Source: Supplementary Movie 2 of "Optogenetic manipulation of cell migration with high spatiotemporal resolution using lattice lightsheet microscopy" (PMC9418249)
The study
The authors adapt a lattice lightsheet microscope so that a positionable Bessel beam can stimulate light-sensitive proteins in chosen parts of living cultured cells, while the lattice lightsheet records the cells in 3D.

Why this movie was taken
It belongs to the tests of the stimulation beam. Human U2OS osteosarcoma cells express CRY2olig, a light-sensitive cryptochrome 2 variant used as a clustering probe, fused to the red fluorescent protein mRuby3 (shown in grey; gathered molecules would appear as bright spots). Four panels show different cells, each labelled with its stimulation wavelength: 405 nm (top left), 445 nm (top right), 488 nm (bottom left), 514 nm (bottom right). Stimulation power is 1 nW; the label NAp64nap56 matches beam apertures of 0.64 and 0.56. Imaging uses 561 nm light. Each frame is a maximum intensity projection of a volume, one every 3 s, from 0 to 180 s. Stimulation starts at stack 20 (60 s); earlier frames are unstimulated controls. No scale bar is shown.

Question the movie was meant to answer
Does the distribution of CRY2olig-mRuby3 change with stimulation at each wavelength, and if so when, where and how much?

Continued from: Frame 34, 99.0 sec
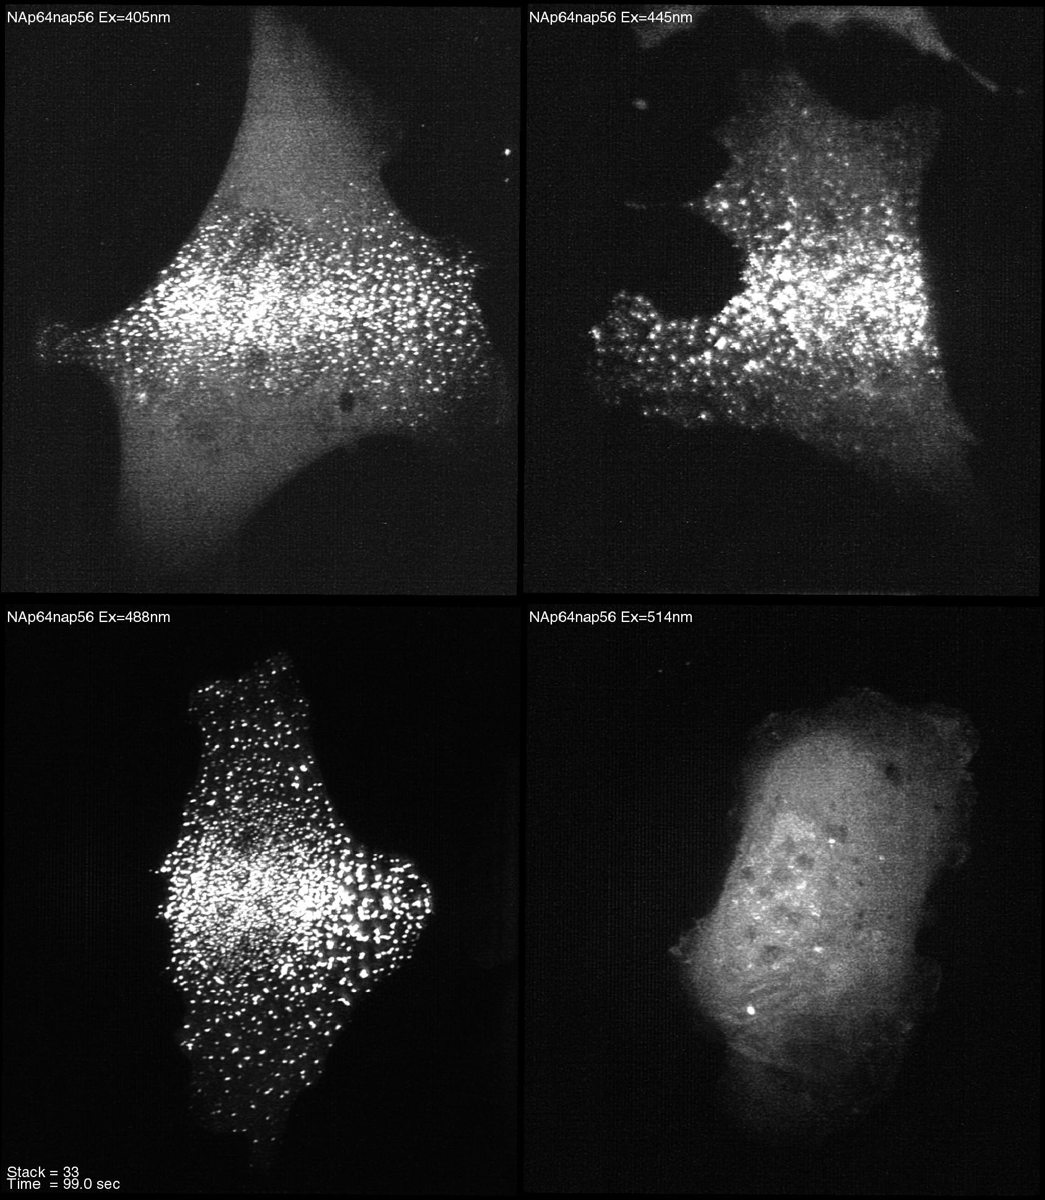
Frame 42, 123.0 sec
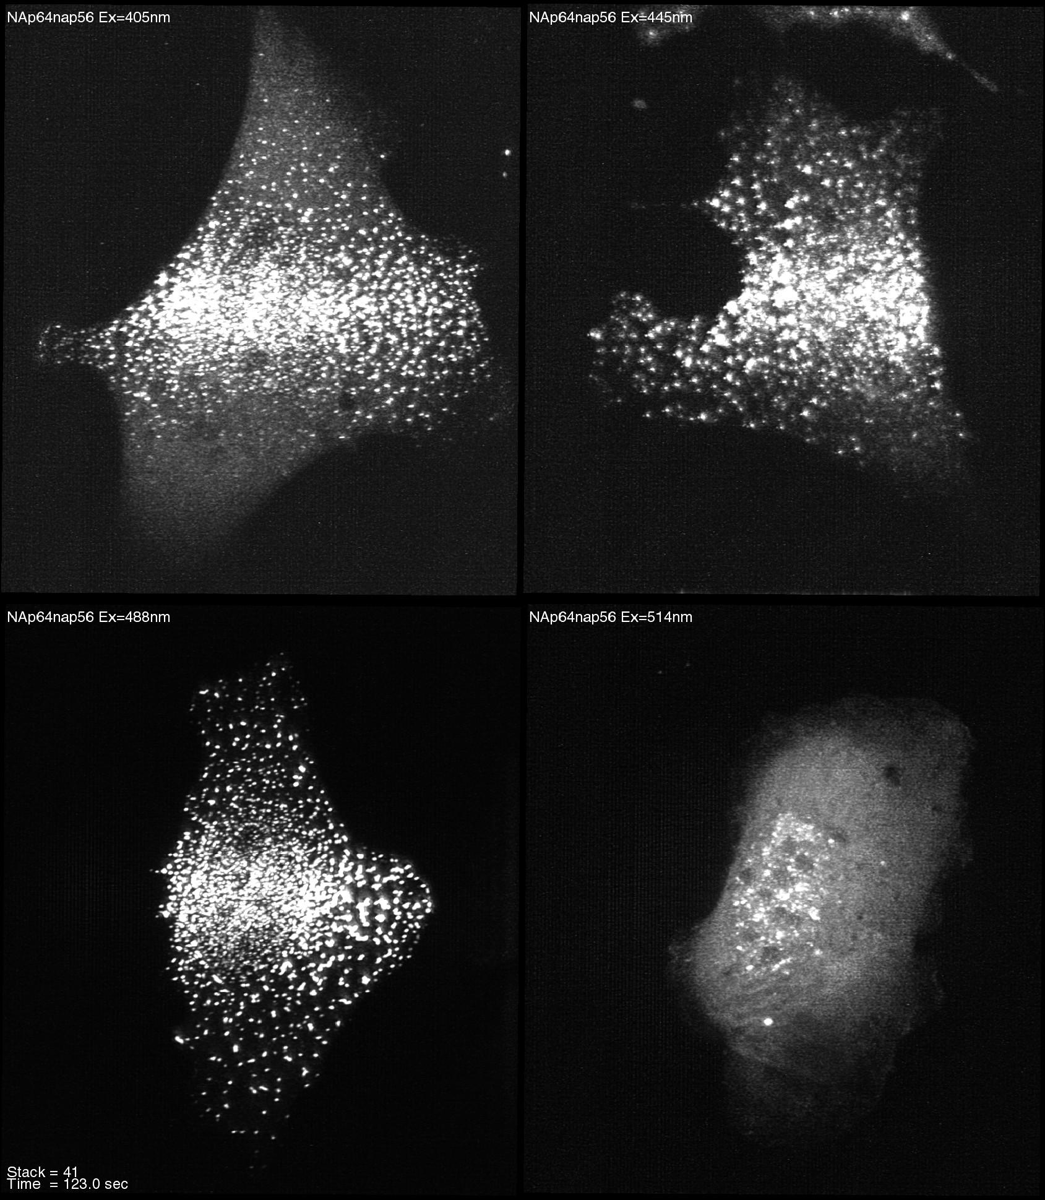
CRY2olig clustering keeps spreading, but the four cells are at different stages. In the 405 nm cell, clusters advance steadily into one arm, sparser toward its tip, while the opposite end is still mostly haze, dimming as free protein is drawn away, with the first few clusters at its base. The 445 nm cell's clusters coarsen and now populate its far end, with a few along the opposite margin.

A neighbouring cell near the 445 nm cell also turns from smooth to spotted, from about 105 s, soon after the facing end of the main cell. Scattered or flanking stimulation light reaching beyond the band would explain this most simply, and I may have given diffusion too much weight earlier. But a thin strand linked the two cells before stimulation, so exchange of activated protein through it cannot be ruled out, and the neighbour might extend out of view into the beam.

In the 514 nm cell, clusters multiply throughout the nucleus, sparing the nucleoli, while the cytoplasm stays mostly smooth. The nuclear envelope may slow the escape of activated molecules, letting them reach the assembly threshold while cytoplasmic ones dilute away. CRY2olig's known preference for speckle-like nuclear sites in HeLa cells (PMC5482817) is at least as good an explanation.

The 488 nm cell barely changes, probably because its free pool is nearly exhausted.

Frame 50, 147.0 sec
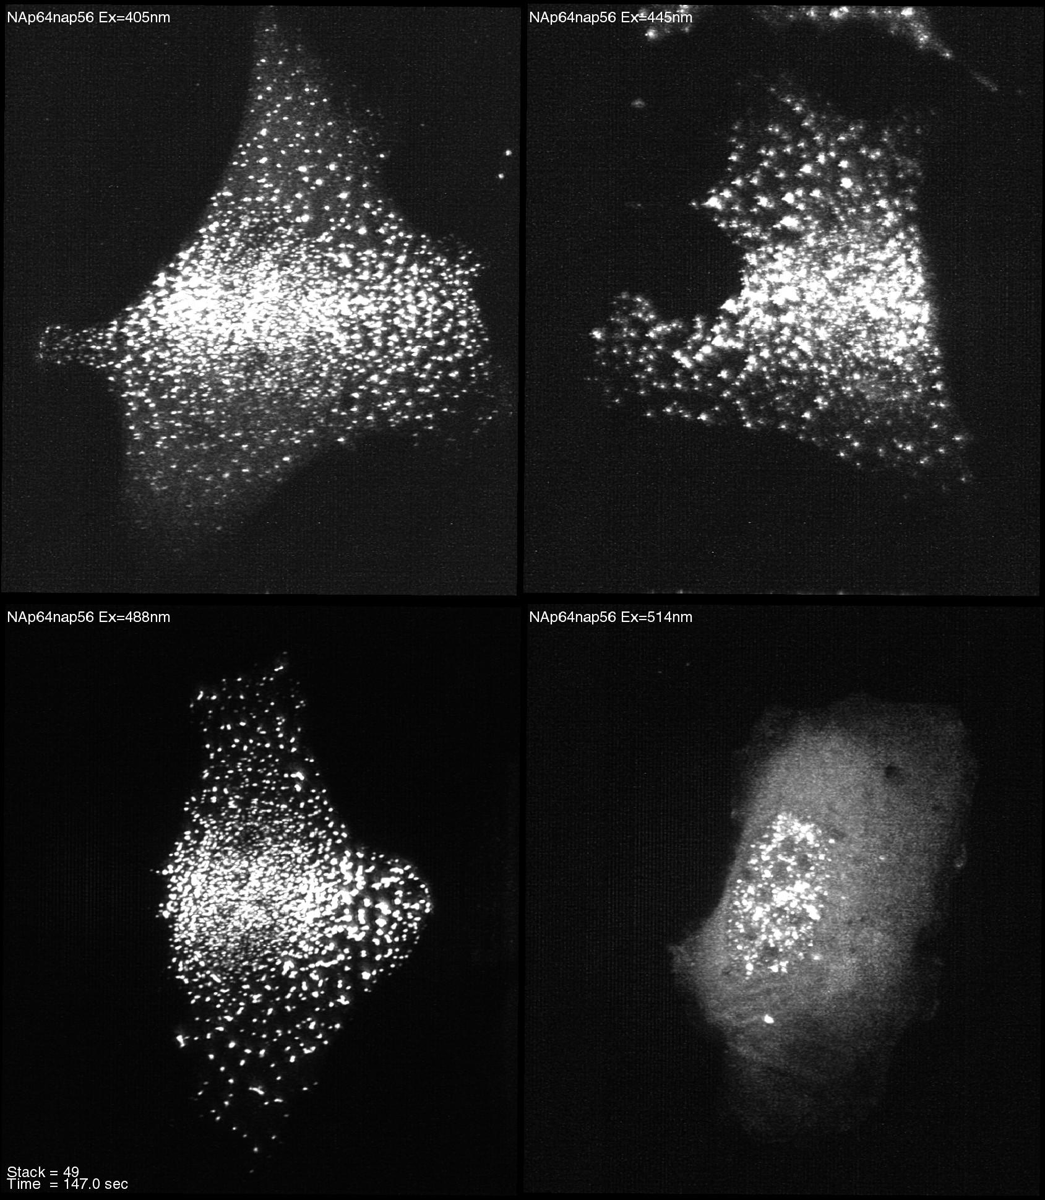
CRY2olig assembly has now reached almost every part of the 405 nm cell. Clusters advance to the tip of the leading arm, then spread sparsely into the opposite end, which was still mostly haze at 123 s, and the haze in both ends dims as they form. Few clusters probably nucleate where activated molecules are scarce, so each draws on a wide surrounding pool and can grow large, whereas dense nucleation in the band leaves many small ones competing.

The 445 nm cell follows the same course: its last hazy corner becomes spotted and clusters at the other end coarsen. Its neighbour's spots also sharpen, still favouring stray light. The 488 nm cell changes little beyond slight coarsening and drift, consistent with a nearly spent pool.

In the 514 nm cell, clusters grow brighter and coarser but stay within the nuclear outline, supporting a truly nuclear location. Retention by the envelope still fits, as do nuclear crowding or binding to nuclear structures that lower the assembly threshold. The cytoplasm keeps its brightness while the nuclear clusters grow, so they are probably fed mainly from the nucleus's own pool.

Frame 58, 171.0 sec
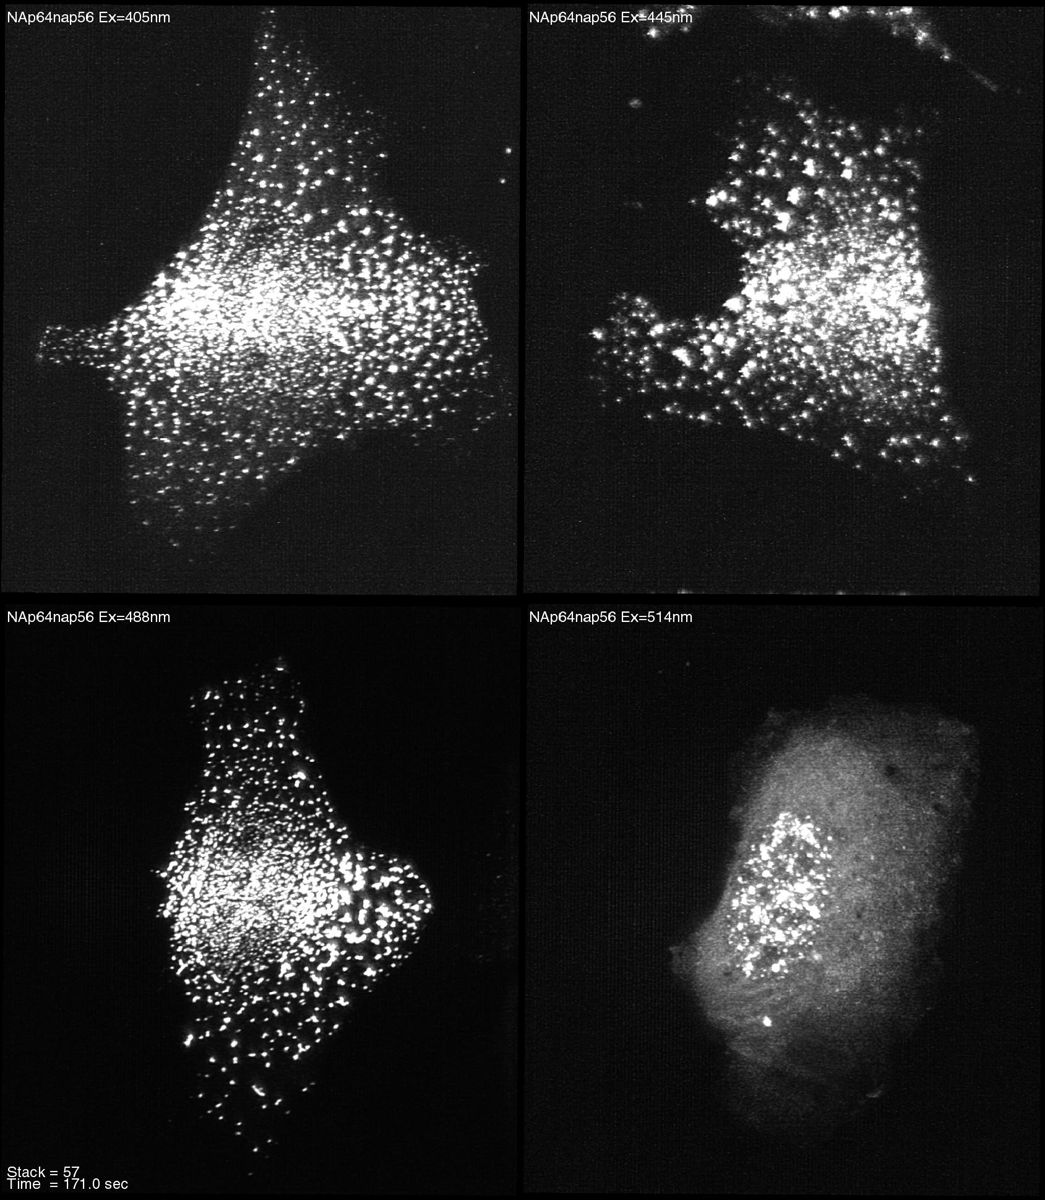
CRY2olig assembly is shifting from forming new clusters to enlarging existing ones, except where it arrived last. In the 405 nm cell, the last hazy end keeps gaining small, separate spots toward its tip, and the remaining haze in both ends fades as free protein is drawn in, though bleaching may contribute. These latest clusters stay small, so my earlier link between sparse nucleation and large size is incomplete: time to grow and local protein supply, lower in thin ends, probably also matter.

In the 445 nm cell, clusters at the far end and in the side lobe hold roughly the same number and grow only slightly, so uptake of the last free protein probably matters more here than merging. Some clumps there and in the 488 nm bulge are irregular or elongated, suggesting that clusters touch and stick without quickly rounding up, more like a gel than a fluid droplet; unresolved neighbours could look similar.

The 514 nm cell's nuclear clusters coarsen slightly and remain confined. Its cytoplasm has now begun to respond as well: fine separate specks appear, mostly in the part away from the nucleus, about 60 to 80 s after the first nuclear grain. The cytoplasm can therefore assemble CRY2olig too, only later and more weakly. The cell's thin margins still ruffle.

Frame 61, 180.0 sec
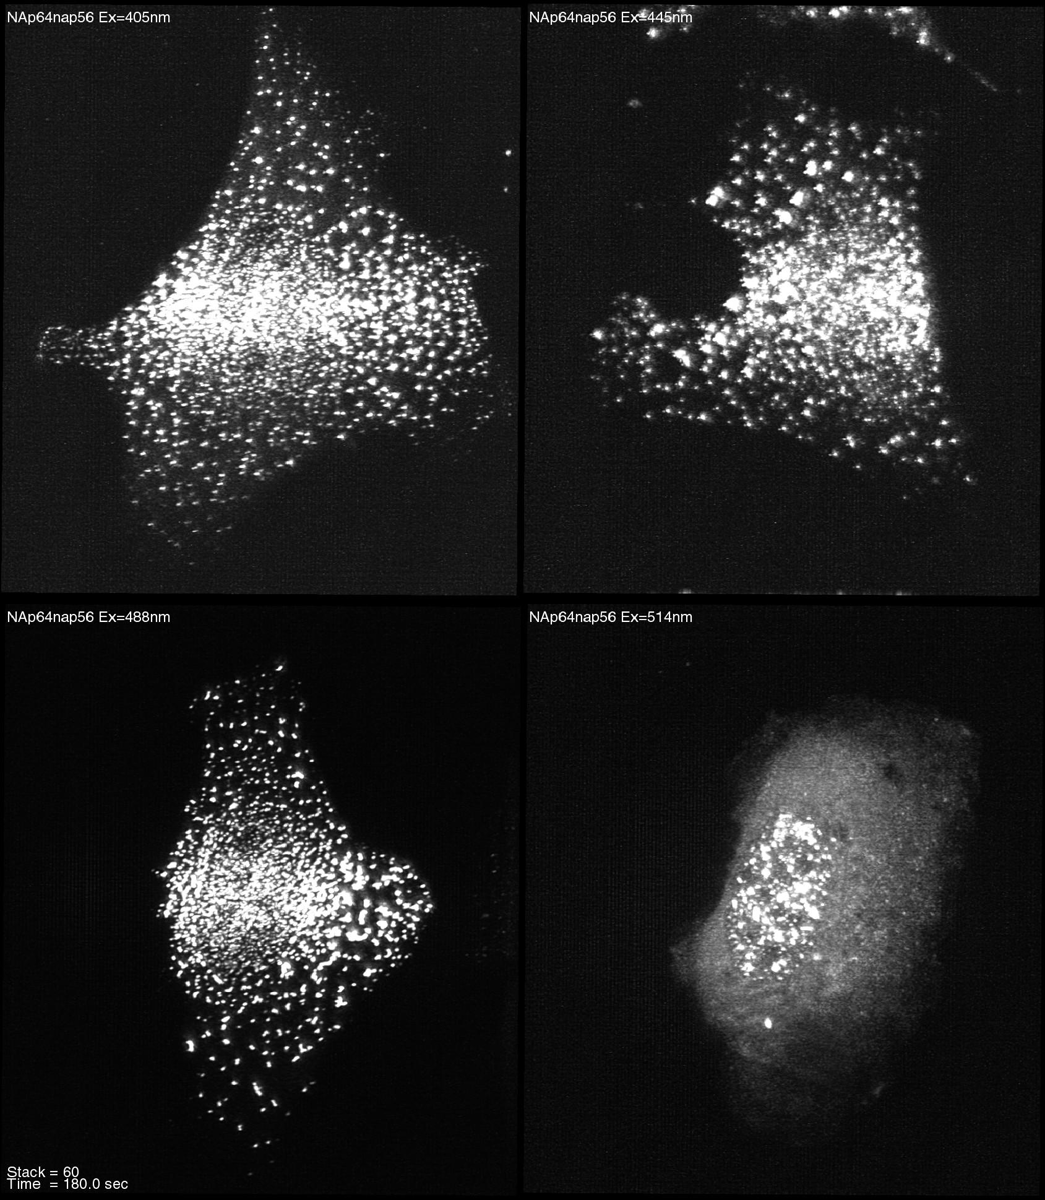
CRY2olig has reached a plateau in the 488 nm cell and is approaching one in the 445 nm cell: over these 9 s their clusters mostly hold their places and shapes. With little free haze left to feed growth, further coarsening probably depends on slow collisions between clusters too large to diffuse far. The big clumps in the 445 nm cell and the 488 nm bulge stay irregular, which still fits gel-like contacts. The 405 nm cell is still gaining: a few more spots appear in the last end to respond, those already there sharpen, and its contrast between clusters and haze continues to rise slowly.

The 514 nm cell has not finished either. Its nuclear clusters persist, while its cytoplasm fills with more fine specks, which confirms small assemblies forming there, though most cytoplasmic protein remains dispersed.

Over the whole movie, clustering follows stimulation at every wavelength, earliest at 488 nm and latest and mainly nuclear at 514 nm. With one main cell per wavelength, expression and delivered light remain confounded with wavelength, and reversal in the dark is untested; in COS7 cells, large CRY2olig clusters persisted for at least an hour in the dark while small ones came apart within 10 min (PMC5601944).

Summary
CRY2olig carries a flavin that absorbs blue light; in other work, photoexcited molecules stick together. Here, CRY2olig-mRuby3 stays dispersed in all four U2OS cells through 57 s, apart from a few older spots, so 561 nm imaging alone drives no visible assembly. At 60 s, fine grains appear in the 488 nm cell's nuclear region, and by 63 s hundreds of clusters fill a band across the cell. The 445 nm cell brightens faintly at 60 s and the 405 nm cell forms spots at 66 s; both have clear bands by 75 s. Assembly then spreads outward, reaching the 488 nm cell's tips by about 90 s and almost all of the 445 and 405 nm cells by about 147 s. The haze fades as clusters probably capture free protein. In the 445 nm cell only part of that fading is depletion, because a neighbouring cell and a fragment outside both cells dim by about 10 to 15% as stimulation begins. The 514 nm cell's nucleus brightens smoothly from 60 s, turns grainy from about 90 s and fills with clusters; faint cytoplasmic specks follow from about 150 s. By 180 s the 488 nm cell is at a plateau, the 445 nm cell is close to one, and the 405 nm cell still gains slowly.

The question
Partly answered. Distribution clearly changes after stimulation at every wavelength: compare 0 and 57 s (dispersed) with 63 and 75 s (bands at 488, 445 and 405 nm) and 90 to 180 s (spread, plus the 514 nm response). Clustering starts in the nuclear part of a band across the 405, 445 and 488 nm cells and then fills almost all of each; at 514 nm it is late and mostly nuclear, with only fine cytoplasmic specks by 180 s. "How much" is only qualitative, because bright clusters saturate and projections overlay depth. One main cell per wavelength cannot separate wavelength from expression or delivered light, and there is no unstimulated control after 60 s.

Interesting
First, the nuclear region leads in all four cells, by about one frame at 405, 445 and 488 nm and by about a minute at 514 nm. In the companion power series, the cell given the least light (0.5 nW) also clusters first in its nucleus, so a late cytoplasm probably marks a weak effective dose rather than something special about 514 nm. The order is fairly certain; the cause is not. CRY2olig accumulates at speckle-like nuclear sites in HeLa cells (PMC5482817), the envelope may retain activated molecules, and the thicker nucleus may simply show grain sooner. Stimulating nucleus or cytoplasm separately, comparing nuclear-export and nuclear-import versions, and labelling speckles would test this.

Second, a neighbour of the 445 nm cell forms clusters too, from about 105 s, suggesting that stray light contributes to the spread. My confidence is only moderate to low, since a thin strand linked the two cells and the neighbour might reach the beam out of view. Aiming the beam at empty medium beside a cell, or giving one brief pulse and watching the spread, would separate light from diffusion.

Third, clusters are coarse in the 488 nm bulge and 445 nm lobe but fine over the nucleus, and some clumps stay irregular. In the bulge they become fewer as they enlarge, which fits merging; in the 445 nm cell their late growth comes without loss of number, which fits uptake of free protein. Chromatin may limit merging, and contacts may be gel-like; confidence is low because projection and resolution could mislead. Single-plane imaging, photobleaching recovery and tracking of fusions would help.

